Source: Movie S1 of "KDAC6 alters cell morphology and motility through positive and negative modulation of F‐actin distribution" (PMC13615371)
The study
The authors use live and fixed imaging of HT1080 human fibrosarcoma cells, comparing wild type with lines in which one of the two KDAC6 catalytic domains is inactivated at the endogenous gene, or KDAC6 is knocked out, to test what each domain does in motility and actin organisation.

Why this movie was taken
It is the wild-type example in a set of four movies, one per cell line. Cells were transiently transfected with Lifeact-EGFP, which binds F-actin, so only some cells are fluorescent. Left panel: phase contrast; right panel: green fluorescence of the same field, in greyscale (brighter means more Lifeact signal). Cells are sparse, in a 96-well plate, imaged with an Incucyte at 20X every 5 min. The printed clock runs from 0:00 to 4:00 (49 frames, so hours:minutes). Scale bar 50 µm.

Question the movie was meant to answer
How do unmodified HT1080 cells move and change shape, and where is F-actin in a cell relative to its movement?

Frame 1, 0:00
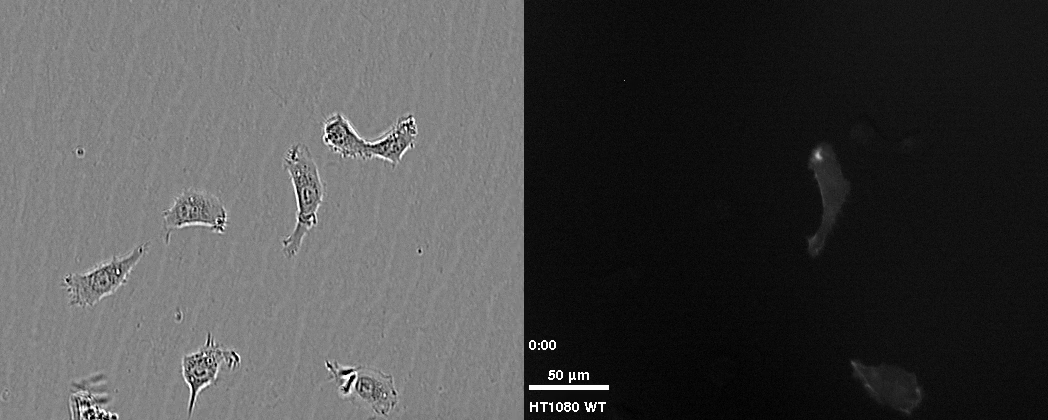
HT1080 fibrosarcoma cells crawl by coupling actin assembly to adhesion and contraction. In migrating cells generally, Arp2/3-driven branched actin pushes out lamellipodia, new adhesions grip the substrate, and myosin II pulls on actin bundles to bring the body and tail forward. KDAC6 could tune this cycle because its known substrates include tubulin and the actin-binding protein cortactin; these wild-type cells, with both catalytic domains active, set the baseline.

The cells are sparse, so most can move with little contact from neighbours, and they already differ in shape. One is a fan with a broad convex edge and a concave opposite side, a form typical of a polarised crawler, while others are spindly or carry thin processes. Two bodies joined by a narrow bridge may be daughter cells or one stretched cell.

Two cells clearly express Lifeact. The elongated one, about 70 µm long, concentrates F-actin in a compact focus near one end, with weaker enrichment at the other end and a thin line along its concave side, probably a contractile bundle spanning between adhesions. The other has patchy F-actin at its margin. Diffuse signal includes unbound probe and reflects cell thickness. A single frame cannot show whether the bright focus marks a front, a ruffle or a retracting rear.

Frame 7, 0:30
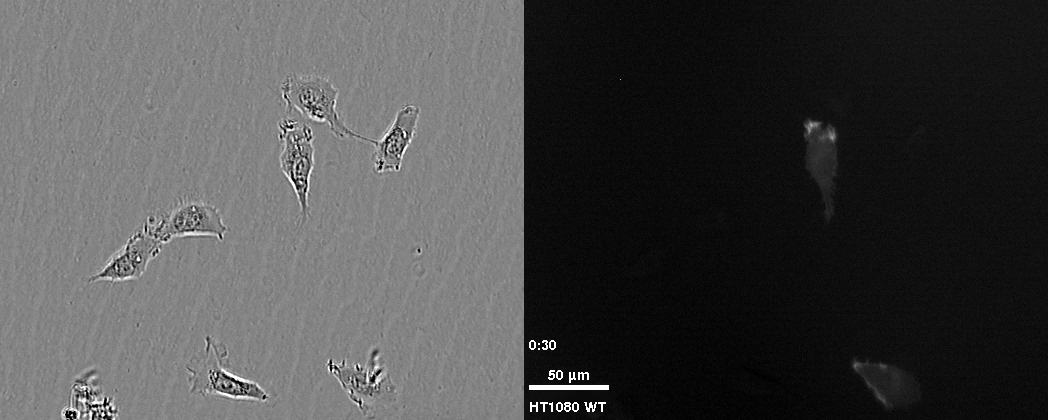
The Lifeact cell is crawling with its F-actin-rich end in front, which settles the earlier question: the bright focus marks a protrusive front. That edge advances about 15 µm while the tail comes forward about 20 µm, most of it between 0:10 and 0:20, so the cell briefly shortens. Rear adhesions probably let go as myosin II contracts. Around 0:15–0:20, F-actin-rich protrusions also form along the formerly concave flank where the thin line was; they then subside as F-actin concentrates at the front, as if competing protrusions resolve into one.

Polarity is labile elsewhere. The spindly cell's narrow end becomes its front while its broad end tapers into a tail, and it reaches the fan cell by about 0:25. The joined pair now looks like two cells: one spreads a lamella and pulls away, thinning the bridge to a thread. This could be a late division bridge or a stretched adhesive tether. The other Lifeact cell barely travels despite F-actin at its margin, so marginal F-actin alone does not ensure displacement.

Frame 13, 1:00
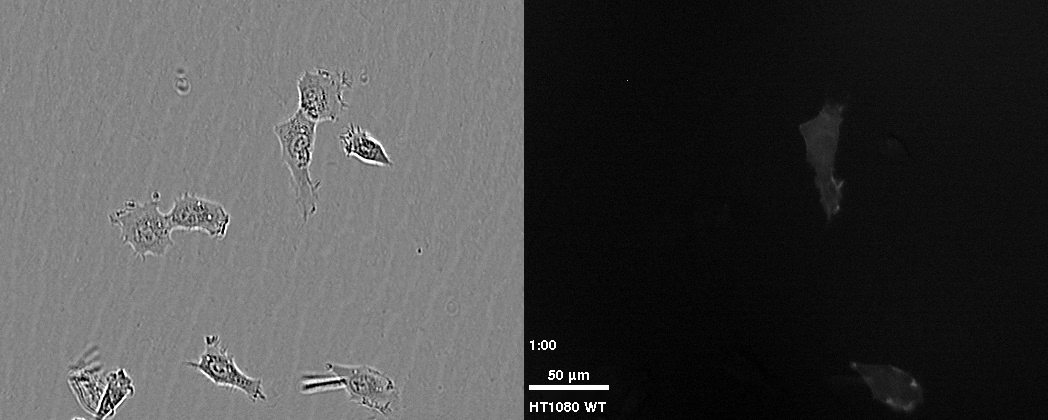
The Lifeact cell loses its dominant front after meeting a neighbour and begins protruding from its former tail, consistent with contact inhibition of locomotion, although in another study HT1080 cells were not on average repelled by each other (PMC6589087). Its F-actin-rich front broadens against the unlabelled cell ahead at 0:35–0:40. By 0:45 a dim lamella appears to overlap that cell, while bright F-actin remains at one front corner, then fades. The thin tail shortens into a blunt, F-actin-edged end by 0:50 and re-extends about 15 µm by 0:55, so assembly has probably shifted there. At 1:00 the cell is pulled out between two ends, with no net reversal yet.

The neighbour's bridge is intact at 0:35, has parted by 0:40, and its stub has pulled in by 0:45, suggesting stored tension but not distinguishing tether from division bridge. Its former partner shortens, then shifts toward the group with a ruffling edge leading. The spindly cell stays against the fan cell and spreads its tapered rear. The slower Lifeact cell switches its F-actin from its tapered end to the opposite margin at 0:40–0:45, back at 0:50, and over again by 1:00, with little displacement, so neither side yet holds a front.

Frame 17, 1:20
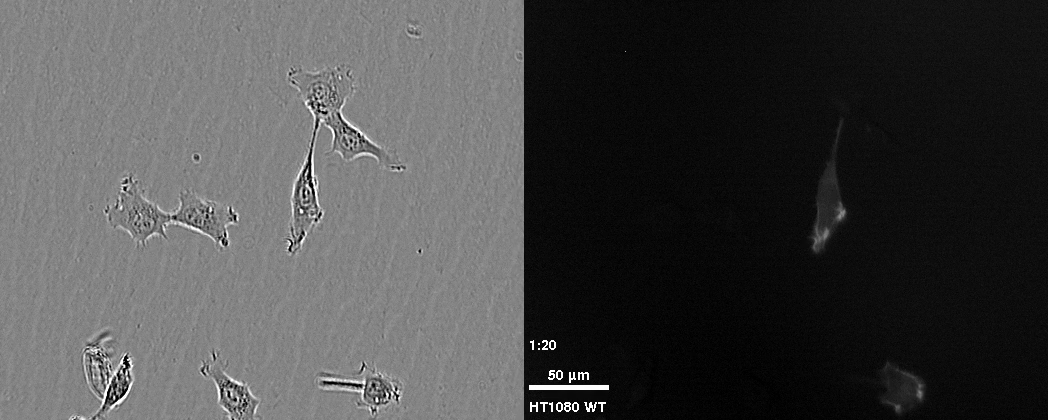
The Lifeact cell completes its reversal, with its former tail now leading and its former front drawn out as a tail. Protrusion comes first: F-actin brightens at the new tip at 1:05, and the tip advances about 20 µm by 1:10 while the nucleus barely moves. The tip then nearly stalls as the nucleus and body come forward about 25 µm. The new front probably gripped first, and myosin II then pulled the body toward it. F-actin lines along the front's sides at 1:10–1:15 may be contractile bundles; by 1:20 it forms two bright foci, at the tip and one corner. The stretched tail still reaches the neighbour, so its adhesions have not fully released.

The neighbour's former partner reaches it by about 1:15, its opposite end tapering into a tail. The fan and spindly cells ruffle at their far ends as their junction narrows. The slower Lifeact cell retracts its tapered end toward its F-actin-rich margin, which hardly advances, so it mainly contracts.

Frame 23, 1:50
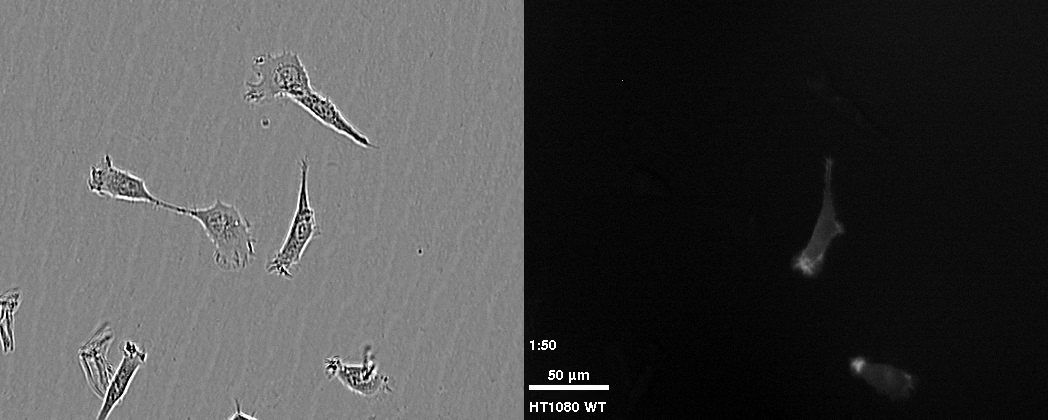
The Lifeact cell completes its separation from the neighbour. Its stretched tail still reaches the pair at 1:25, but by 1:30 it has let go and recoiled about 30 µm, consistent with stored tension and abrupt adhesion failure. The front creeps only about 15 µm over the whole interval, with no clear surge after release, so tail grip was probably not its main limit. The two front foci resolve into one dominant F-actin-rich tip. Weaker F-actin spikes fan from the blunt rear at 1:30–1:35; the rear then stays put and narrows into a new tail, suggesting it re-anchored.

The slower Lifeact cell repolarises: its dim end extends about 15–20 µm by 1:30, and F-actin then concentrates there while fading opposite.

The fan and spindly cells move apart with outward-facing fronts, stretching their junction into a thread. The neighbour and its partner instead travel together about 30 µm, the partner trailing, so contact does not always cause separation.

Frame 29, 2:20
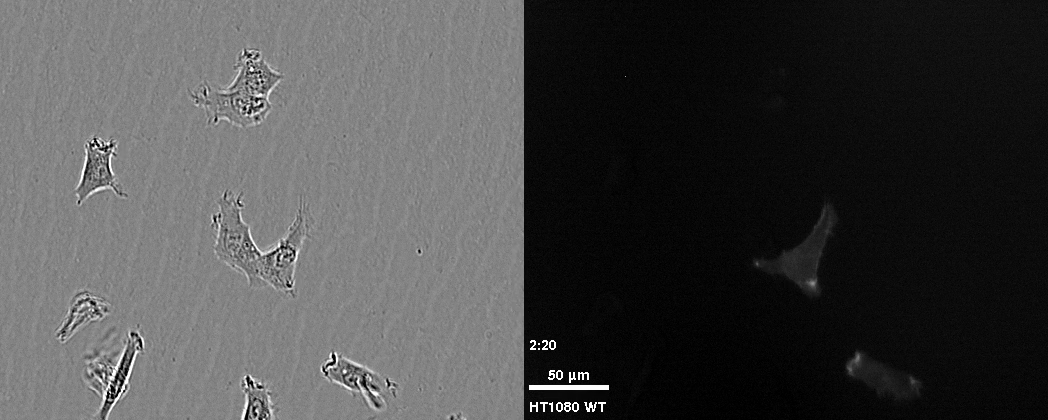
The Lifeact cell is losing its single front again as it meets the broad cell of the fan–spindly pair. F-actin widens across its leading edge by 2:00, then splits. One arm extends about 20 µm by 2:15, overlapping the broad cell with only weak F-actin, while the stronger focus stays at the free corner and dims. Contact probably favours the free corner without blocking protrusion. The tail slides in about 25 µm in small steps, unlike the earlier abrupt recoil, so its adhesions probably release progressively.

The fan–spindly thread parts between 2:00 and 2:05. Both cells pull in their stubs, and the broad cell then spreads a ruffled edge from its former tail side, away from the new contact.

The neighbour's partner retracts its long tail about 50 µm within 10 minutes, rounds against the neighbour, then re-spreads, so the stored length is quickly converted into new protrusion.

The slower Lifeact cell extends, withdraws and re-extends its far end while its F-actin-rich end barely moves: protrusion without net travel.

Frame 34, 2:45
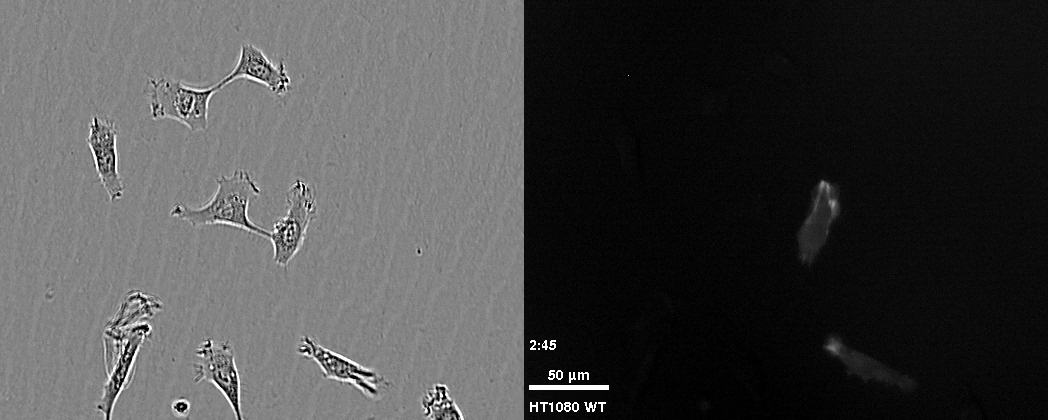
The Lifeact cell reverses a second time, again turning its tail into a front. F-actin leaves the free corner for the long flank by 2:25. Small flank protrusions then appear nearer the tail at 2:30–2:35, and F-actin edges the tail tip by 2:40. This could be a travelling assembly zone or separate bursts; five-minute sampling cannot tell. The tip advances about 15 µm by 2:40 while the nucleus hardly moves. By 2:45 the dim arms have collapsed and the nucleus has jumped forward, so assembly again precedes the rear's release, probably under myosin II pull.

The broad cell spreads away from this contact, so both partners repolarise. The thread between them lacks Lifeact signal and probably belongs to the broad cell. The neighbour and its partner, which earlier travelled together, now pull apart with outward-facing ruffles, so their cohesion was temporary.

The slower Lifeact cell now travels. It retracts its far end by 2:35 as F-actin concentrates opposite; that F-actin-rich end then advances about 15 µm and the far end re-extends. The body centre shifts about 13 µm toward the F-actin-rich end, so this extension and retraction cycle yields movement as well as stretching.

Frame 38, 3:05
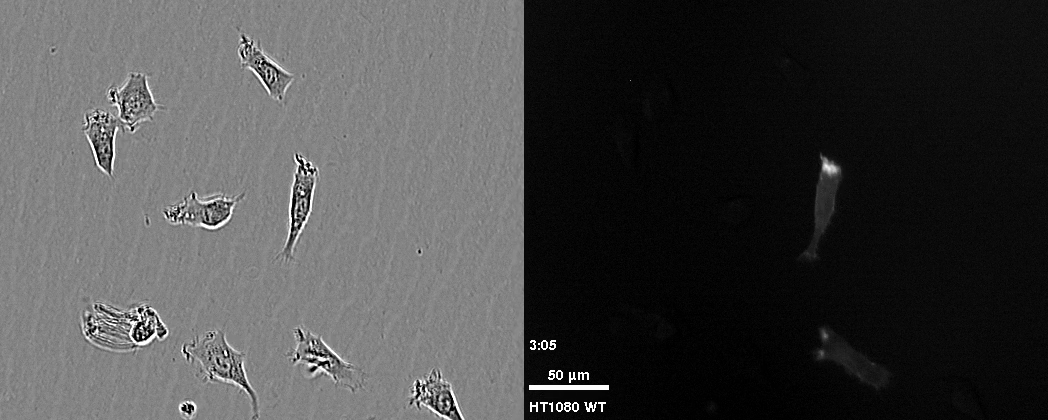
The Lifeact cell settles into its new polarity: F-actin concentrates first and the front advances afterwards. Its flank F-actin gathers into a compact cap by 2:50–2:55 while the tip hardly moves, then the tip advances about 15 µm by 3:05, most of it after 3:00. Stronger coupling of actin flow to adhesions could explain the delay, but so could release from the thread to the broad cell, which thins to a fine strand at 2:55 and is gone by 3:00. A faint Lifeact spike points along that strand, so the thread may not have belonged only to the broad cell. The rear recoils, then re-extends a weakly F-actin-positive foot; held at both ends, the cell elongates and narrows.

The broad cell collapses its upper lamella and ruffles at its far end. The neighbour and partner separate by 2:55; one soon contacts another cell, and the other forms a front on a different side.

The slower Lifeact cell retracts its far end about 30 µm by 2:55, then partly re-extends it. Its F-actin band splits into two corner foci by 3:00, dimmer by 3:05, perhaps competing protrusions. The body centre still moves on about 10 µm and the front about 8 µm, so the competition does not stop its drift.

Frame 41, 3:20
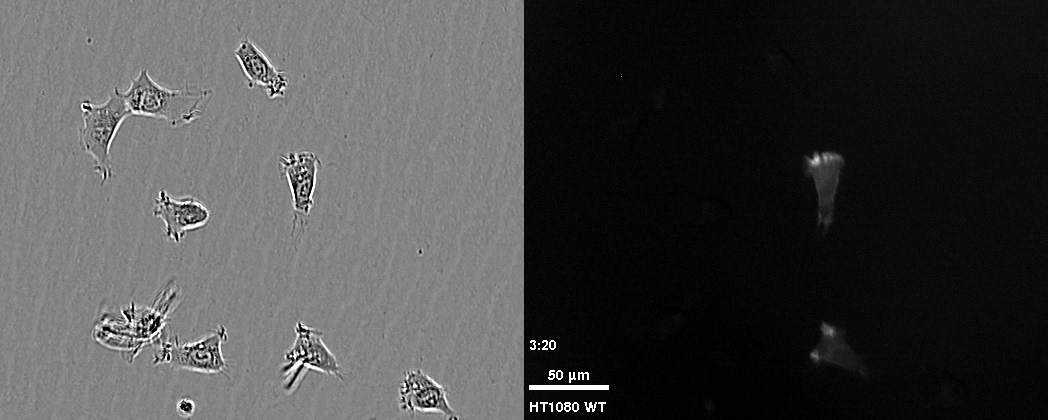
The Lifeact cell is now shortening rather than travelling. Its tail, with the foot it re-extended earlier, retracts about 25 µm by 3:15, while the F-actin-rich front barely advances, so rear release again fails to push the front ahead. The front instead widens, roughly doubling by 3:20. Its compact F-actin cap shifts toward one corner at 3:15, then spreads along the edge as several short ribs, which could be ruffles or small bundles. Thin F-actin spikes re-form at the rear, probably new attachments or stretched retraction fibres.

An isolated cell ahead of it retracts and rounds by 3:10, then ruffles and elongates from its opposite end. No neighbour touches it, so reversal does not require ongoing contact, although an earlier encounter could still have primed it.

In the pair in contact, one cell spreads about 35 µm away from the junction; the other retracts and regrows its tail. They remain joined.

The slower Lifeact cell pulls in its far end while its two F-actin corners alternate in brightness, consistent with unresolved competition.

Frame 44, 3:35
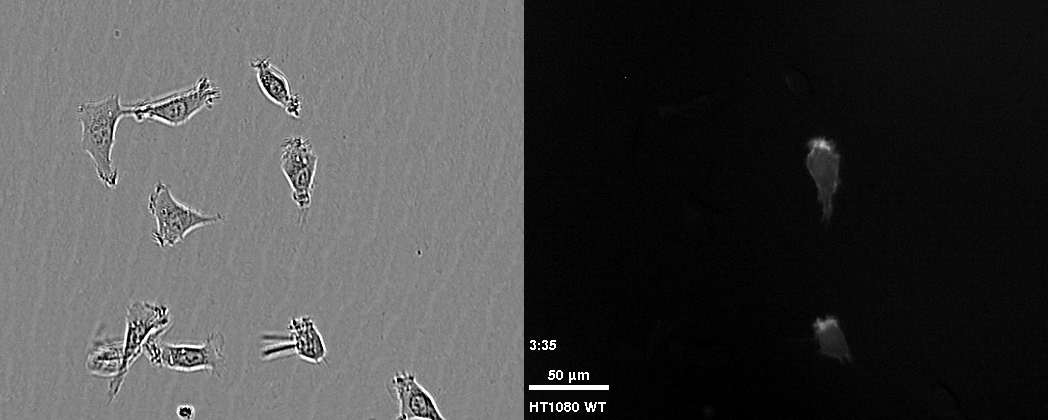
The main Lifeact cell resumes travel, turning its broad front back into a narrower leading cap. F-actin first outlines a convex edge and both shoulders at 3:25, then gathers at the tip by 3:35, while the front advances about 10 µm in small, uneven steps. The tail initially lengthens about 4 µm, then pulls in about 9 µm by 3:30 as it thins to a neck ending in a weakly F-actin-positive foot; by 3:35 the foot has hardly moved and the neck has filled. The foot has probably re-gripped while contraction draws the body forward, so front and rear are better coordinated than in the preceding shortening.

The slower Lifeact cell resolves its two-corner competition: one focus vanishes by 3:25 and the surviving one spreads along the edge. Its far end retracts about 15 µm, mostly after 3:30, which carries the body centre about 8 µm closer to the F-actin, but the front gains only about 4 µm. One dominant F-actin zone is therefore not enough for fast protrusion; weak adhesion or rapid retrograde flow could explain this.

In the joined pair, one lamella collapses into a spindle and the junction stretches into a thread. The isolated cell rounds, then re-elongates with ruffles at both ends.

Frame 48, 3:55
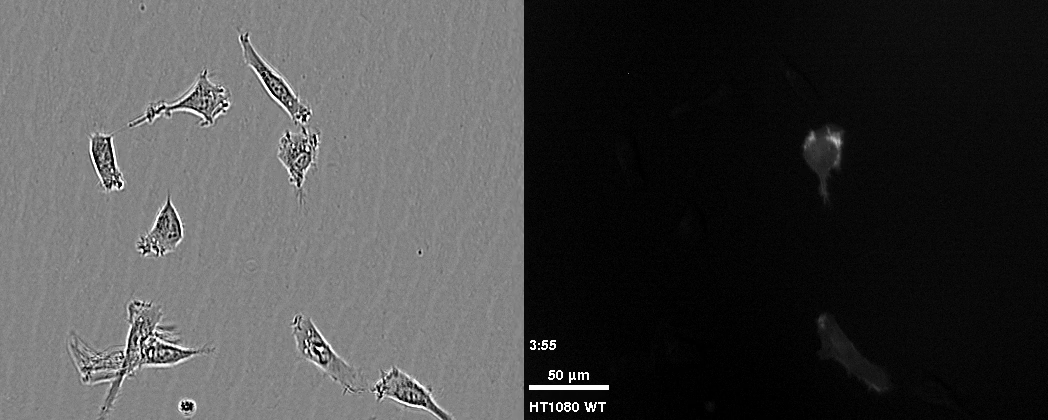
The main Lifeact cell loses its single front once more, this time as the formerly isolated cell elongates at both ends to about 65–70 µm and reaches it. Its F-actin cap shifts to one corner by 3:45 and fans into a ribbed fringe by 3:50, before clear contact. By 3:55, F-actin splits into two shoulders with a gap facing the neighbour, stronger on one side and down that flank. Contact therefore probably biases widening already under way. The front gains only 5–10 µm while the tail narrows and shortens, so the body rounds up.

The slower Lifeact cell repolarises: its F-actin-rich edge dims by 3:40 but stays put, and its opposite end extends about 30 µm, carrying only weak F-actin, until it almost meets an unlabelled cell at 3:55. Spreading thinner lowers diffuse signal, but the bright edge fades too. A broad lamella thus needs no intense F-actin focus.

The joined pair's thread stretches as one cell retracts, and by 3:55 only a barely visible strand still spans the last gap.

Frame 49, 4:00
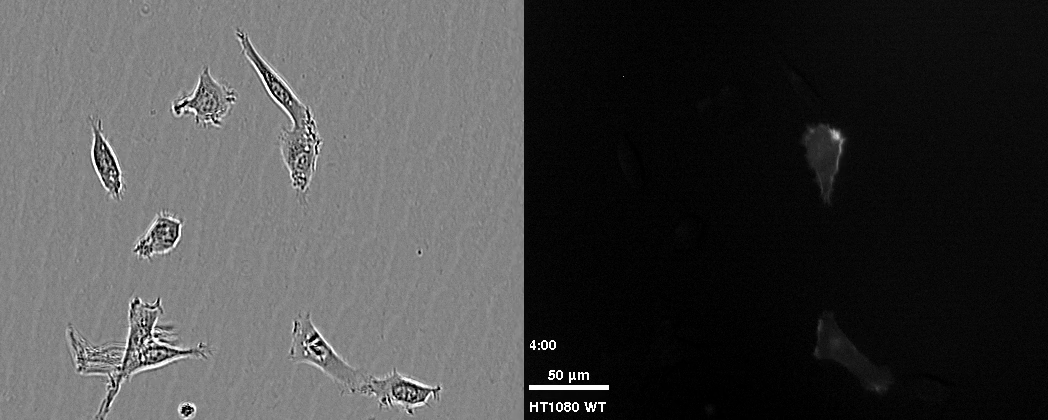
The main Lifeact cell resolves its split front without travelling. F-actin fades from one shoulder and persists at the other, right beside the contact, so contact does not simply suppress assembly there. The ribbed fringe down that flank gives way to a smooth line about 20 µm long, perhaps a contractile bundle between adhesions. Front and tail tip stay put while the rounded body flattens and fills its neck into a wedge, so the earlier rounding was brief and the tail probably still adhered. The movie ends before showing whether the cell will turn.

The joined pair's last strand is gone. One partner pulls in its tail by about 30 µm within five minutes, probably by contraction once the strand broke; the other cell re-extends toward it.

The slower Lifeact cell keeps its broad, dim lamella, whose tip now touches the unlabelled cell ahead, with weak F-actin along one edge and no bright focus at the contact.

In the main cell F-actin usually marked the end that led; in the second cell the match was much looser. Travel also requires adhesion and rear release.

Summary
HT1080 cells crawl by assembling F-actin at a protrusion, probably gripping the substrate there, then bringing body and tail forward, probably by myosin II contraction. Polarity is easily rewritten. The main Lifeact cell led with its F-actin-rich end until about 0:30, lost that front after meeting a neighbour, and reversed by 1:20. Its old tail let go between 1:25 and 1:30 and recoiled about 30 µm. After meeting the broad cell it reversed again by 2:45, then alternated travel, tail shortening and front widening until new contact at 3:55. These reversals left it only about 20–25 µm from its start, after a path of roughly 200 µm.

The second Lifeact cell moved less overall (roughly 155 µm of path) but drifted more consistently. It hardly moved until about 1:10, then drifted about 40 µm between 2:20 and 3:35, through repeated far-end extension and retraction. It then repolarised, stretched about 30 µm the other way, and touched an unlabelled cell by 4:00, which drew its centre back to about 32 µm from its start. Unlabelled cells switched between fans, spindles and tailed forms, joining and separating through threads that parted at 0:35–0:40, 2:00–2:05, 2:55–3:00 and 3:55–4:00.

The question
Partly answered. Wild-type cells change shape repeatedly and move with frequent reversals. In the main cell F-actin is brightest at one end or margin, usually the leading one: at 0:00–0:30, at the new front at 1:05–1:20, and at the opposite end at 2:40–3:05. When it moved clearly, the bright end lay ahead in about four fifths of steps. In the second cell the figure was only slightly above half, although its focus did lie toward its drift at 2:20–3:35; stretching and retraction of its dim far end shift its centre either way. The match is imperfect in both: F-actin can be bright while the front stalls (3:15–3:20), and the second cell extends a broad lamella with weak F-actin (3:40–4:00). Only two cells are clearly labelled, five-minute sampling blurs timing, and Lifeact signal also reflects thickness. The movie alone says nothing about KDAC6 function.

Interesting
1. F-actin brightens and the tail protrudes before the nucleus moves (1:05–1:20, 2:40–2:45). Reversal may therefore start with protrusion rather than rear release. In Dictyostelium, an attractant starts movement by front protrusion and a repellent by myosin-driven rear retraction (PMC5863766), so these contact-associated reversals look more like the first. Moderately sure: two events in one cell. Test with faster imaging of Lifeact, paxillin and myosin II, or by activating Rac locally in tails.

2. Contact has varied outcomes: reversal, temporary joint travel (1:20–1:50), or F-actin persisting beside the contact (4:00). An isolated cell also reversed (3:10–3:20). In another study HT1080 cells were repelled by epithelial cells but not, on average, by each other (PMC6589087), so contact may bias an unstable polarity rather than dictate it. Moderately sure that outcomes vary, unsure why. Test by scoring many collisions against matched isolated cells, or on micropatterned tracks.

3. Bright F-actin without advance and a broad lamella with weak F-actin suggest that accumulation and protrusion can be uncoupled. Fast retrograde flow, weak adhesion or thickness could explain this. Low confidence in the cause. Test with a cytosolic volume marker, actin speckle imaging, and substrates of graded adhesiveness.

